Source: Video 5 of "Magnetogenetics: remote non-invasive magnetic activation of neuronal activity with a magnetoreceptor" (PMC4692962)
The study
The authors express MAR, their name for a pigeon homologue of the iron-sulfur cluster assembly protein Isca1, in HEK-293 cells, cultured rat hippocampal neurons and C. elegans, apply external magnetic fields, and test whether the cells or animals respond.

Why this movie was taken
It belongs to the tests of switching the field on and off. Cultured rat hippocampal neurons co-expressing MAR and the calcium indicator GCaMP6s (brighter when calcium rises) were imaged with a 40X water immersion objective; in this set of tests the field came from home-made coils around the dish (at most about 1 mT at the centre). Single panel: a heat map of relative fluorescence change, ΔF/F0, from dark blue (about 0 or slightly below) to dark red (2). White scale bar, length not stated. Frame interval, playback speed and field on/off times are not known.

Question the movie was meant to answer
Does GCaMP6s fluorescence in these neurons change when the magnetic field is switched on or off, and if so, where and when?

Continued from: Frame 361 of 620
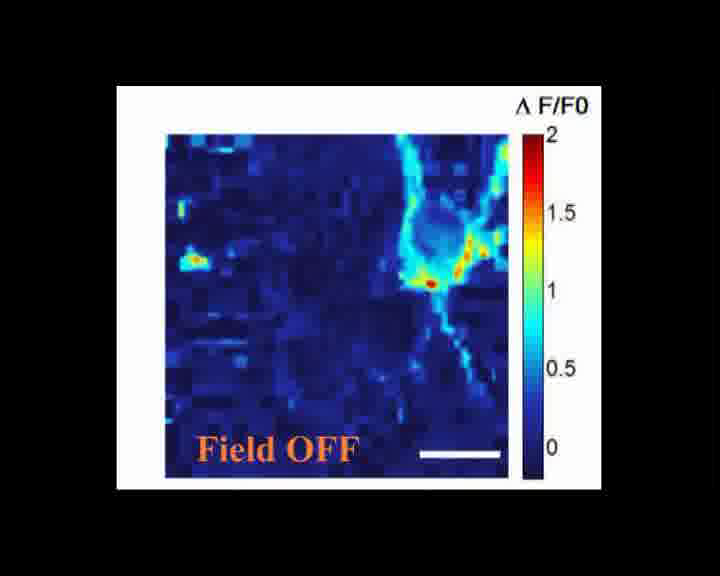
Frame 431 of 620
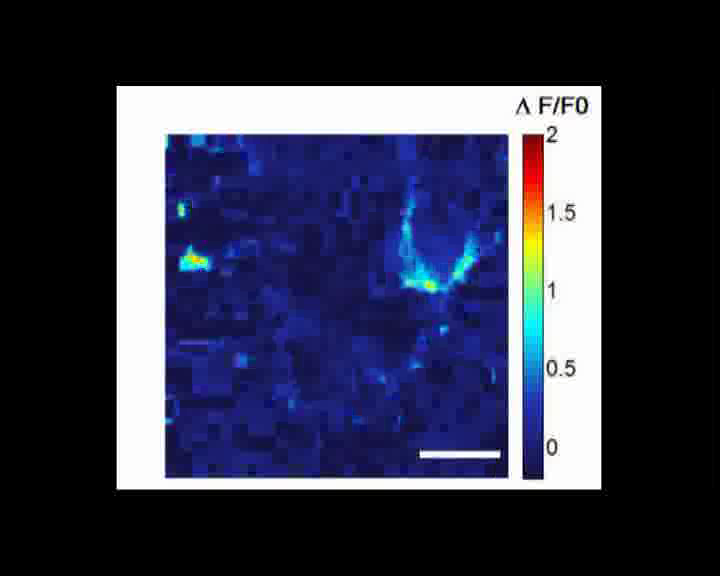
The upper neuron takes its second transient to a peak and then clears most of the added calcium. Frame 361 was not yet the peak, as I had implied: by frames 369–373 the lower rim is saturated near 2 and the soma interior reaches about 0.5–0.8, so firing or sustained depolarisation probably continued.

By frames 379–385 extrusion and ER uptake clearly outpace entry. The processes above and below lose much of their signal, and the soma interior falls to about 0.4. Clearance then slows. At frame 419 it reverses briefly: the rim gains about 0.13, the soma 0.05 and the upper process nearly 0.1, then all fade over the next ten frames. The background does not brighten with them, so a few extra spikes adding calcium are the likeliest cause. By frame 431 the interior is at 0.1–0.2 and the rim mostly at 0.5–1.2.

The "Field OFF" label disappears at about frame 375, soon after the peak, but both labels last about 50 frames, so it is probably a timed caption and its loss need not explain the decay. The burst ends by itself, as the first did. The lower neuron remains silent, leaving slow field responses and spontaneous bursting unresolved.

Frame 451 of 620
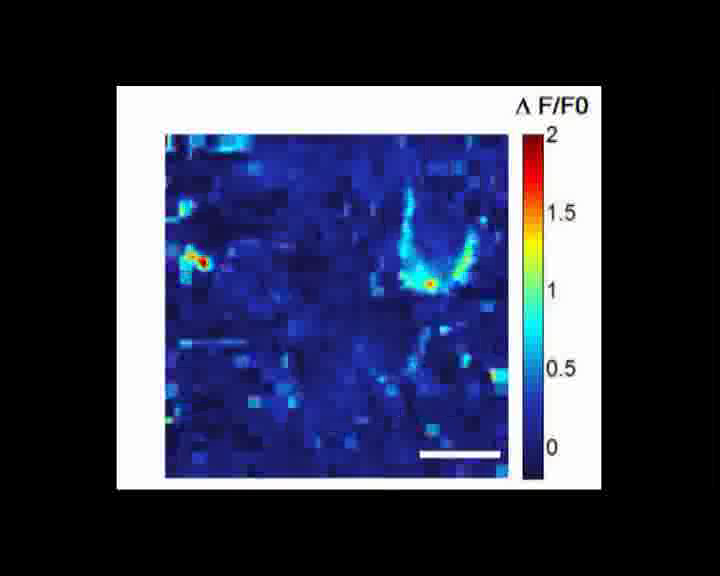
The upper neuron has nearly stopped clearing calcium, and it shows no convincing new entry. Its soma interior holds at about 0.15 through frame 449, so extrusion and ER uptake are now roughly balanced by whatever still enters or leaks from stores, perhaps calcium that mitochondria took up during the burst. At frame 451 the soma, rim and upper process each rise by about 0.1, with one rim spot near 1.5. That would look like renewed spiking, but cell-free areas rise by almost as much in the same step, so a video refresh explains most of it.

The persistent signal is a U along the lower edge and sides while the interior is almost at baseline. Residual calcium alone explains that poorly; a small shift of the cell since F0 was measured probably contributes.

A short process segment near the lower neuron brightens a little from frame 438, but that cell's interior stays silent. No field label shows, so nothing here bears on switching.

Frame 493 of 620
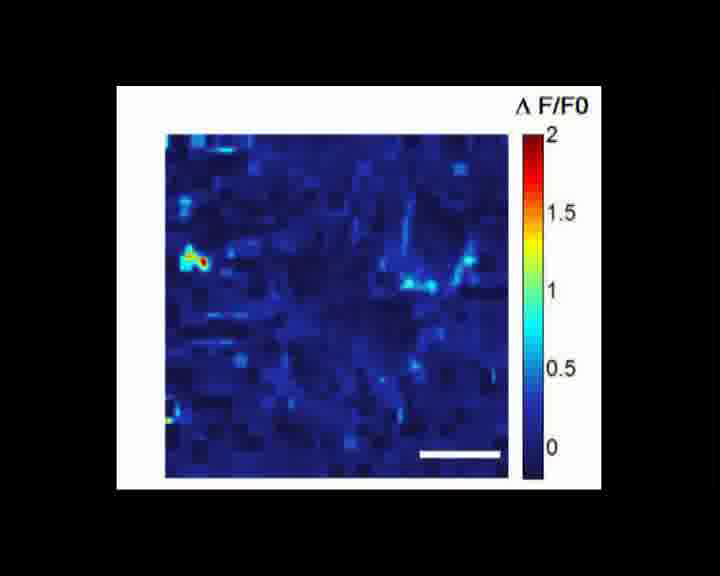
The upper neuron is still clearing the calcium from its second transient, so the near-balance I described at frame 451 was only a slow stretch of the decay. Its soma interior slips from about 0.1–0.2 to zero or slightly below by frame 493, while the rim falls from 0.6–1.2 to roughly 0.3–0.8. The decline is gradual to frame 472, pauses through 486, then drops again by 493. Specks elsewhere dim in that last step too, so part of it is probably a video refresh.

Because the rim sinks along with the soma, more of its signal was probably real calcium than I allowed last time, though it is still uneven enough that low F0 or a small shift may contribute. About 140 frames after onset, this recovery resembles the first but leaves a brighter rim, perhaps because more calcium entered.

The lower neuron stays silent. With no label showing and no new entry, the cell is returning to its between-burst state.

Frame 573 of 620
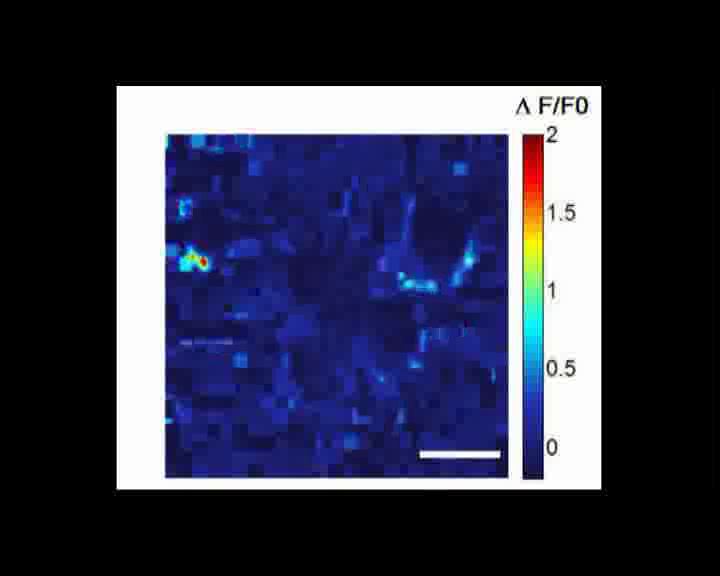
The upper neuron fires a small calcium transient with no field label showing, then returns to its low between-burst state. After its soma sinks below baseline and its rim fades to about 0.3–0.6 by frame 507, both jump by frame 509 and keep building to about frame 517: the soma interior climbs to about 0.15, the rim reaches roughly 0.8–1.3 in places, and the process above brightens with them. The rise covers the cell's own shape while cell-free areas hardly change, so a video effect is unlikely. It fits a short run of spikes opening voltage-gated calcium channels.

Half of the somatic rise is gone by frame 533, about 16 frames after its peak, against roughly 40 frames for each of the two large transients, as expected if less calcium entered. The soma lingers just below zero until about frame 551, then falls close to its lowest level by frame 557 and stays there, although parts of the rim remain near 0.5–0.8.

This event, beginning more than 180 frames after "Field OFF" appeared and far later than the delay before either large transient, strengthens the case for spontaneous firing. The lower neuron's soma stays silent.

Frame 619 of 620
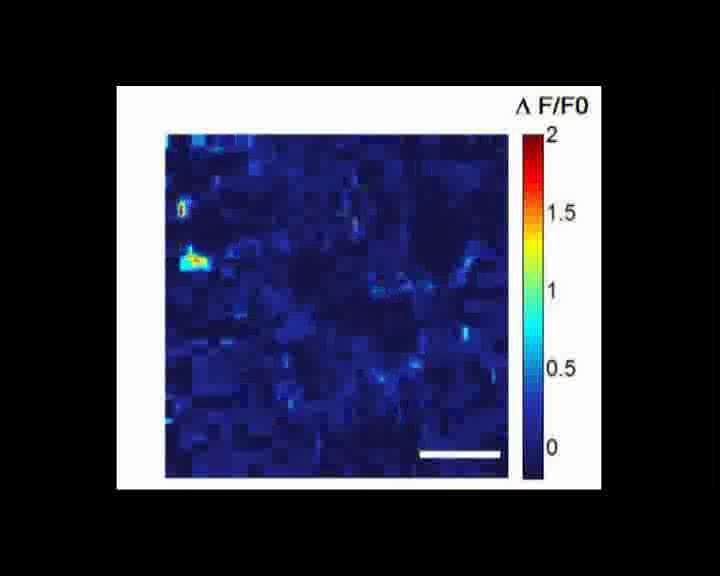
The upper neuron ends the movie in its low-calcium, between-burst state, with no field label showing and no new transient. Its soma interior stays below baseline throughout, reaching the lowest value the scale shows by about frame 585, while the lower rim slips from about 0.5–0.8 to 0.3–0.5 and the process above it fades. Extrusion and ER uptake are probably removing the last calcium near the membrane, although coarser video blocks in the final frame exaggerate the drop. Some spots at the lower neuron's edge brighten at frame 581, but so do scattered specks elsewhere and its interior does not, so it remains silent.

Across the movie, one neuron produced two large, self-ending transients, about 22 frames after "Field ON" and 26 after "Field OFF", plus a smaller one from frame 509 and a few faint flickers, one of them before any label. The delay and similar response to opposite changes do not fit a channel simply held open by the field. A slow response to switching remains possible, but a neuron that also fires small events unprompted makes spontaneous bursting at least as likely; repeated switching and neurons lacking MAR would be needed to separate them.

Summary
These cultured neurons keep resting calcium low by pumping it out of the cell and into the ER; firing lets calcium in, and GCaMP6s brightens as it binds it. One neuron produced nearly all the activity. Its signal sank over the first 50 frames, possibly the tail of an earlier transient, with a faint flicker at frames 33–35. "Field ON" appeared near frame 49. Calcium rose at frames 71–73 through soma and processes together, peaked around frames 83–89, and was falling by frame 93. From about frame 217 until the next large rise the soma sat at the lowest value the scale can show, probably because F0 was measured while calcium was raised. The rim flickered once more near frame 275.

"Field OFF" appeared near frame 325. A second rise began at frame 351, peaked around frames 369–373 with the rim saturated near 2, then cleared with pauses and one small rebound at frame 419. A smaller third transient began at frame 509 with no label, peaked near frame 517 and lasted until about frame 555. The cell ended quiet at frame 619. A second, fainter cell outline, probably a neuron, never showed a convincing somatic transient. Calcium entry probably came from bursts of spikes, but voltage was not recorded.

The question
The movie answers this partly. GCaMP6s fluorescence does rise after each labelled change, in the soma and processes of one neuron: from frame 71, about 22 frames after "Field ON" appeared, and from frame 351, about 26 frames after "Field OFF". Frames 73, 107 and 361 show these rises clearly. Neither is immediate, and the first decays without any switch-off label. The unlabelled transient from frame 509, the faint flickers and the declining signal at the start all suggest spontaneous activity. One cell, one switch each way, unknown timing and no MAR-free control cannot show that the field, or MAR, caused either rise.

Other work argues for caution. Another group, expressing pigeon Isca1 (there called MagR) in rat hippocampal neurons, found no calcium response to about 1 mT, and saw spontaneous oscillations that were not locked to switching and also occurred in neurons without MagR (PMC5352684).

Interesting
Processes brighten first and the upper centre of the soma last in the second transient: at frame 361 a rounded, dimmer region sits inside a bright shell. This is probably the nucleus, with less indicator or delayed calcium. In cultured hippocampal neurons dendritic calcium does rise faster than in other parts of the cell (PMC9795003), but calcium also crosses the nuclear envelope freely (PMC1950097), and the soma started below the scale, which can exaggerate the lag. Low to moderate confidence; a nuclear marker, nucleus-targeted GCaMP and unclipped raw fluorescence would test it.

Both large transients keep building after onset, end without a matching label, and take about 40 frames to fall by half, against about 16 for the smaller event at frame 509. This could reflect longer bursts, with mitochondria slowing recovery. Low to moderate confidence; patch recording with imaging, synaptic blockers, and inhibitors of mitochondrial uptake would test it.

The neighbouring cell stays silent while an active process runs past it. It may lack a strong synaptic connection, express little GCaMP6s or MAR, or be unhealthy; I cannot choose between these. Raw fluorescence, MAR staining, a potassium challenge at the end, and paired recordings would separate them.

